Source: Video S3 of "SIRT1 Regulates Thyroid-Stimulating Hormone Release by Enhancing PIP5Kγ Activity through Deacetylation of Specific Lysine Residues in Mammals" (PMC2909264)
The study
The authors ask whether and how SIRT1, a NAD-dependent deacetylase, affects hormone release from the pituitary. They raise or lower SIRT1 in primary cultures of rat anterior pituitary cells and examine thyroid-stimulating hormone (TSH).

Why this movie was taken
It is the SIRT1 knockdown (RNAi) condition of a set of three; the others are control cells (Video S1) and SIRT1-overexpressing cells (Video S2). Constructs and RNAi were introduced by electroporation, and living cells were imaged 1 day later at 37°C. EGFP fused to TSHβ, the TSH-specific subunit, labels TSH-containing granules. TIRF microscopy (488 nm laser) shows only fluorescence close to the plasma membrane. A granule that vanishes between images may have undergone exocytosis or moved back into the cytoplasm. Single grey panel, 15 small frames; the contrast appears inverted (dark = GFP signal), but the paper does not say so. Images were taken every 5 s; no clock is printed. Scale bar 20 µm.

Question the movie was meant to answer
With SIRT1 knocked down, how do TSH granules near the membrane behave over time, and how many disappear between successive images?

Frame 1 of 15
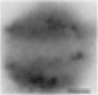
The cell is a secretory cell from rat anterior pituitary, carrying tagged TSH cargo in its granules. It may be a thyrotroph, but the construct was introduced by electroporation into a mixed culture, so the label alone does not identify the cell type; thyrotrophs were only about one in nine endocrine cells in one ultrastructural survey (PMC5086841). In such cells generally, granules bud from the trans-Golgi, travel to the cortex, and dock and prime through SNARE proteins and the phosphoinositide PI(4,5)P2. A Ca2+ rise, driven in thyrotrophs by hypothalamic TRH, then triggers fusion. TIRF reports only TSHβ-EGFP within roughly 100-200 nm of the plasma membrane. With SIRT1 knocked down, the experiment asks whether this near-membrane pool still turns over, since SIRT1 might act on docking, priming or fusion.

At the start, the cell holds a substantial TSH store at its adherent surface. Assuming inverted contrast, TSHβ-EGFP is densest in two neighbouring clusters near one margin, with a broader, weaker accumulation across the opposite half and a small isolated group at one side. A paler band between them holds few granules or is less closely attached to the glass. Taken at its label, the scale bar would make this footprint about 75 µm wide, several times a normal pituitary cell, so absolute sizes are doubtful. Thyrotroph granules are under 100 nm (PMC5086841), so the larger patches probably hold many unresolved granules, but a compact focus could be few or one. One frame cannot show whether they are docked or release-competent.

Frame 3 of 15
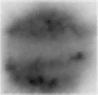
Most of the near-membrane TSH store stays in place over these 10 s, so the knockdown cell shows little net loss of it, although exchange of single granules within a patch would go unseen. The two dense clusters at one margin, the isolated group at the side and the focus in the opposite half all persist. Granules held this steadily are probably tethered or docked at the cortex, though their fusion competence cannot be judged.

One candidate departure stands out. A compact TSHβ-EGFP focus at the edge of the broad accumulation fades within the first 5 s and remains only a diffuse streak, even though signal across the cell has recovered from a brief overall dip that was probably focus or exposure. It may have released its cargo or moved deeper. Dense-core granule fusion can finish between such images, so the absence of a visible puff decides nothing.

In the larger cluster, two foci now separate, while its neighbour is somewhat weaker; small granule movements or partial loss could explain both.

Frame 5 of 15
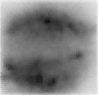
The knockdown cell is now redistributing its near-membrane TSH store, with local losses and gains rather than uniform depletion. In the larger cluster, one of the two foci that had separated loses its distinct peak within 5 s, and the other weakens by 10 s, while the neighbouring cluster persists. The TSHβ-EGFP cargo may have been released or its granules may have moved deeper; lateral merging could also explain the lost separation.

Across the cell, a pre-existing focus becomes compact and stronger between 5 and 10 s. The oblique streak beside it, which lies where the compact edge focus faded at the start, strengthens over the whole interval and stands out as clearly as that focus first did. The first candidate departure is therefore weak evidence for release: the same granules probably backed away and returned, unless others replaced them. Granules at both sites probably moved closer to the membrane or gathered together, since synthesis of new hormone is far too slow. The isolated group thins to one main focus.

This makes the store more mobile than my earlier reading suggested, so persisting patches need not contain the same docked granules. Release remains unproven without evidence of cargo leaving the cell.

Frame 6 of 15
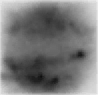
The knockdown cell brings granules into close contact with the membrane only briefly at some sites. The focus across the cell that had strengthened by the last image loses most of its TSHβ-EGFP contrast within 5 s, leaving a faint remnant, and the oblique streak beside it weakens too. This is the sharpest candidate disappearance so far, but the signal averaged over its surroundings hardly changes and the cell's outer margin beyond it spreads outward at the same moment. Granules shifting or moving out of sharp focus as the contact with the glass changes would explain that well. Fusion is not excluded: EGFP is partly quenched in acidic granules and brightens two- to threefold when they are neutralised (PMC4474633), so pore opening could have brightened the cargo just before it dispersed. No spreading cloud can be told apart from the general blur.

Meanwhile the isolated focus at the side intensifies sharply, probably as granules move closer to the membrane or gather there, although fusion-linked brightening is possible. The two marginal clusters persist. A compact peak stands out again in the larger one, which makes its earlier apparent loss a weak case for release. These opposite changes rule out uniform bleaching, while a tilt of the cell against the glass could produce several of them together.

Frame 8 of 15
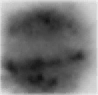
The knockdown cell appears brighter at its adherent surface, but most of the rise is shared by the whole cell and need not mean new granules. Over 10 s TSHβ-EGFP rises by about a tenth above background in the zone just inside the two marginal clusters, in the broad accumulation and equally in the pale band that holds few foci. A closer approach of the cell to the glass, or a change in focus or illumination, would do that. Only along the edges of the clusters' half is the gain clearly greater, about a fifth, so delivery from deeper cytoplasm or local gathering remains possible there. The inner boundary of this half has also crept toward the broad accumulation since 15 s, with the pale band moving ahead of it by about a quarter of its width, so part of the inner zone's gain is granule-rich cytoplasm shifting into place.

The isolated focus weakens within 5 s, then broadens into its fainter companion. Granules may be separating or retreating, or part of the cargo may have been released, but TSHβ-EGFP remains, so this is no full disappearance. The smaller marginal cluster also weakens yet persists, and the oblique streak breaks into two faint spots.

In the broad accumulation, the focus reduced to a remnant in the last image regains strength within 5 s at nearly the same position. Retreat and return, or replacement by another granule, now competes strongly with exocytosis there.

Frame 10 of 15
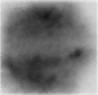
The knockdown cell shifts its contact with the glass from one half toward the other, rather than emptying its store. Within 5 s, TSHβ-EGFP weakens in both marginal clusters, the zone just inside them and the adjoining edge, while the outer margin of the broad accumulation spreads and strengthens. By 10 s the clusters' half has lost roughly a tenth of its signal but the opposite half has lost none, so neither bleaching nor uniform dimming explains it. The larger cluster's compact peak dissolves into a diffuse patch and does not return by 10 s. Because cargo remains across this whole region, granules probably backed slightly away from the membrane or spread along it; mass exocytosis should have left it emptier.

The isolated focus sharpens as its neighbours blur, then weakens slightly with its companion still attached, which fits a tilt better than a uniform focus loss. In the broad accumulation, the main focus persists and moves outward with the surrounding pattern. The two faint spots left from the oblique streak merge into background within 5 s, making them new but weak candidates for disappearance: retreat or release fits equally.

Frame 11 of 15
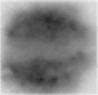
The knockdown cell abruptly changes how it sits on the glass, and the most striking disappearance happens in that same 5 s. The pale band and much of the granule pattern around it jump back toward the marginal clusters, by about a fifth of the band's width, the outer margin of the broad accumulation pulls in, and signal across the cell falls by about a tenth. The isolated side focus, prominent and sharp 5 s ago, loses about a third of its TSHβ-EGFP above background and more than half of its contrast with its surroundings, along with its attached companion. Both leave remnants, so not all the cargo has gone. Some granules may have fused and released hormone, but the joint dimming during a cell-wide shift fits better with a shared retreat, or with that patch of membrane lifting slightly off the glass. No dispersing cloud is visible, though one could come and go between images.

The change is not a uniform focus loss, because both marginal clusters stay almost in place and sharpen into compact peaks, and a small spot appears beside them. Two foci also emerge along the edges of the broad accumulation, one of them at the old site of the oblique streak, while the main focus weakens but persists. Tilt would bring these sites closer as it carries the side focus away. The regained peak and the streak's return further support reversible movement or replacement as the explanation for their last losses.

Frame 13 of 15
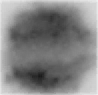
The knockdown cell gathers the TSH store of its clusters' half into the larger marginal cluster without a visible gain overall. TSHβ-EGFP there strengthens over 5 s, first as an elongated mass, and by 10 s again forms the densest patch in the cell, while the zone just inside the clusters loses signal and that half as a whole does not brighten. Over the same 10 s the pale band moves a further quarter of its width toward the clusters, which hardly move themselves. Cytoplasm pushed or drawn toward this margin would compact granules that had lain in the inner zone, so redistribution is a better reading than fresh delivery; retreat from the inner zone together with separate arrivals could still look the same.

The isolated side focus and its companion fade further within 5 s and do not regain a peak by 10 s, leaving only a diffuse band. That makes them the most lasting loss so far, but the focus lies beside the moving pale band, so the shift of the cell may have carried it away from the membrane and exocytosis remains unproven.

In the broad accumulation, the main focus weakens in the first 5 s and stays weaker, while a faint spot nearer the pale band sharpens into a compact focus. One edge focus broadens as the other disperses. Local exchange therefore continues without net emptying of the store.

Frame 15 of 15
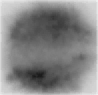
The knockdown cell brings TSH granules back to a site that had seemed emptied. At the isolated side position, a faint spot appears after 5 s and sharpens into a compact TSHβ-EGFP focus by 10 s, with about two-thirds of the contrast it had at the start. It sharpens as the pale band, after one further step toward the marginal clusters, moves back toward the broad accumulation. Through the movie this focus has been strong when the band lay farther from the clusters and weak when it lay near them, so the same granules probably lost and regained contact with the membrane as the cell shifted. This weakens my "most lasting loss" as evidence for exocytosis, although new granules could have replaced released ones.

The larger marginal cluster stays the densest store, while its neighbour loses its compact peak within 5 s and ends as a diffuse streak. In the broad accumulation, the focus near the pale band blurs within 5 s, and the foci along one edge fade by 10 s as the opposite edge strengthens. Retreat, spreading or release could explain each loss.

After about 70 s, the cell keeps most of its near-membrane store, and few disappearances are convincing. Granules that visit the membrane but rarely fuse would fit impaired priming without SIRT1, but only comparison with control cells can test that.

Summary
Dense-core granules in general must be primed at the plasma membrane before Ca2+ can trigger fusion. In this SIRT1-knockdown pituitary cell, whose thyrotroph identity the label does not prove, TSHβ-EGFP forms two marginal clusters, a broad accumulation opposite and an isolated side focus (0 s). Most persist at 10 s, but the pattern then shifts as well as fluctuating locally. From about 15 to 45 s the pale band between the stores moves toward the broad accumulation by about a third of its width, and signal rises across the cell until 35 s. A focus in the broad accumulation strengthens by 20 s, collapses by 25 s and regains strength by 30-35 s. Between 45 and 50 s the pattern jumps back, the cell dims by about a tenth and the side focus largely disappears. The band keeps moving toward the clusters until 65 s while the larger cluster compacts into the densest patch and its neighbour fades. At 70 s the band moves back and the side focus reappears. Much of the change therefore probably reflects cytoplasm or membrane contact shifting against the glass, with granules moving along and away from the membrane, and no large net loss of store.

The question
The movie answers partly. Near-membrane TSH granules persist as a population while individual foci fluctuate. I saw roughly four or five candidate disappearances in 14 intervals, mainly at 0-5, 20-25, 35-40, 45-50 and 60-65 s. Most sites later regain signal: the oblique-streak area by frame 5 and again by frame 11, the broad-accumulation focus by frames 7-8 and the side position by frame 15. Retreat or replacement therefore competes with exocytosis, and no count of released granules is secure, because foci blur together and the cell shifts. One counting rule (a focus losing over 40% of its contrast in one interval) flags 4 of 133 focus-intervals here, against about 17 of 181 in the control movie and 9 of 207 in the SIRT1-overexpressing one. Most of the control losses fall late, around large swings in that movie's overall brightness. The result fits infrequent fusion, but these are single cells with different blur and background, and overexpression does not exceed control, so they do not establish an effect of SIRT1.

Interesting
1. TSH foci reappear at emptied positions (side focus, frames 11 to 15; oblique streak, frames 2 to 5 and 10 to 11). Persistent docking sites could recapture granules or recruit new ones, or the same granules could lose and regain contact. Reappearance is clear; granule identity is unknown. Faster TIRF with a pH-sensitive cargo tag and a syntaxin or SNAP-25 marker could separate recapture from release and refilling.

2. The pale band moves as a unit, with nearly constant width, and the side focus is bright when the band lies away from the marginal clusters and dim when it lies near them (correlation about -0.86 over 15 frames). The nucleus, cortical actin or a raised patch of membrane may form the band, and the cell may be rocking or contracting. The movement is clear because the marginal clusters do not share most of it; its cause is unknown. The control cell's granule pattern stays nearly in place, but one cell cannot link this to SIRT1. A membrane dye, actin marker and nuclear stain would test the cause.

3. The larger cluster becomes denser as the inner zone and its neighbour fade (frames 11 to 15), without a rise in that half's total signal. Lateral compaction fits this better than delivery, with moderate confidence. Photoactivating cargo in the inner zone, with and without actin or microtubule inhibitors, would trace its movement; SIRT1 controls would show whether knockdown matters.

